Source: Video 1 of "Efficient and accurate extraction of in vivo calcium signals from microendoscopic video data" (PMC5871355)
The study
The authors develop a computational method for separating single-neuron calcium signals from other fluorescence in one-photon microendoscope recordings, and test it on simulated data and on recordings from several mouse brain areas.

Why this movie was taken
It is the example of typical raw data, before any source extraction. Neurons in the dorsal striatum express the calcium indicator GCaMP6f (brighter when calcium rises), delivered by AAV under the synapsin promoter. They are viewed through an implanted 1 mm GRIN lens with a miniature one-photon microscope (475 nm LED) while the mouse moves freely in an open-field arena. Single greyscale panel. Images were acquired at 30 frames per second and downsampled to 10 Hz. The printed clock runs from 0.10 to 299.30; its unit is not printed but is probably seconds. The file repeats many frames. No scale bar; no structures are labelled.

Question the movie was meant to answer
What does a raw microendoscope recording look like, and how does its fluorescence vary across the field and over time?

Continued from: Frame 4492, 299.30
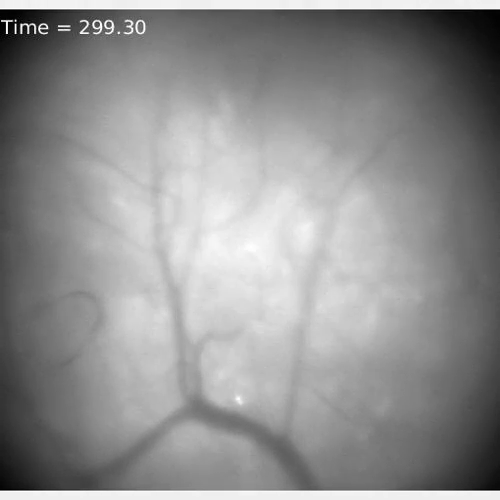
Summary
Striatal neurons, probably mostly spiny projection neurons, stay quiet until excitatory input drives brief firing. Calcium then enters, GCaMP6f brightens, and the signal fades as calcium is cleared. The movie shows this on two scales.

Individual somata brighten for moments, at different times and often again at the same sites. One near the right vessel's upper bend fires at 70.50, 83.30 and 96.60. Two neighbours share the end of the fine right branch: one fires at 20.40 and 170.80, the other at 232.10 and 264.60. The fork pocket likewise holds several cells that take turns. Few stand out at 158.00 or by 299.30.

A broader glow, probably neuropil plus out-of-focus cells, swells for about a second at a time, roughly 40 times in 300 s. The largest rises, by about 7–13%, are near 19.80, 108.40, 120.10, 164.40, 194.20, 204.90, 249.20 and 296.60. The whole field brightens by nearly the same proportion, even over vessels. Common excitatory input is a likely cause, though behaviour and input were not recorded. Illumination changes would also be proportional and are not excluded. Blood volume is a less likely main cause: GFP controls in mouse cortex changed by about 1% at locomotion onset (PMC12119086). Vessels remained in place throughout. Slow brightness fell early, rose again around 120–140 and was lowest after 200, so bleaching alone does not explain it.

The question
The movie answers this clearly in qualitative terms. Raw data are a bright, blurred background crossed by vessel shadows, with few compact cell signals above it. Fluorescence is highest in the core and falls toward the edge, largely for optical reasons (0.10, 299.30). Over time, local bursts (96.60, 264.60) mix with larger shared swings (19.80, 193.70–195.30, 204.90) that saturate the core and hide cells. About 90% of the background's fast fluctuation outside the core is one shared pattern, with smaller regional differences (193.70 to 194.20). Alone, the movie answers only partly which signals belong to which neuron, because of overlap, defocus and saturation. In the paper's source-separated version of this recording (Video 6), nearly all of the swelling is assigned to background, cells appear even under the saturated core at 19.80, and summed cell brightness still follows the glow moderately (correlation about 0.4).

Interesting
1. Shared rises can change place. The upper left faded while the lower right still gained, at 19.80–20.40 and at 193.70–194.20. Local groups may receive input at different moments. Across 28 larger swells there was no consistent order between these regions, so a regular travelling wave is not supported. Confidence in the local differences is moderate. Test with full-rate regional traces, a calcium-insensitive control for blood volume and illumination, and behavioural video.

2. The patch beside the right vessel flared when the shared glow was low (66.80, 90.20, 201.70–203.80, 268.40) and also around a shared rise (188.90–189.40). Video 6 assigns it a compact source, which favours one repeatedly active neuron, though a tight group is possible. I am fairly sure it has local activity. Test with two-photon imaging through the lens.

3. The lowest fork spot stayed bright without clear variation, and Video 6 shows no activity there. It could be an indicator-overfilled or unhealthy neuron, or autofluorescent material. Confidence in its constancy is moderate, because its centre is saturated most of the time; its identity is unknown. Test with lower exposure, excitation near 410 nm, and histology for nuclear GCaMP.

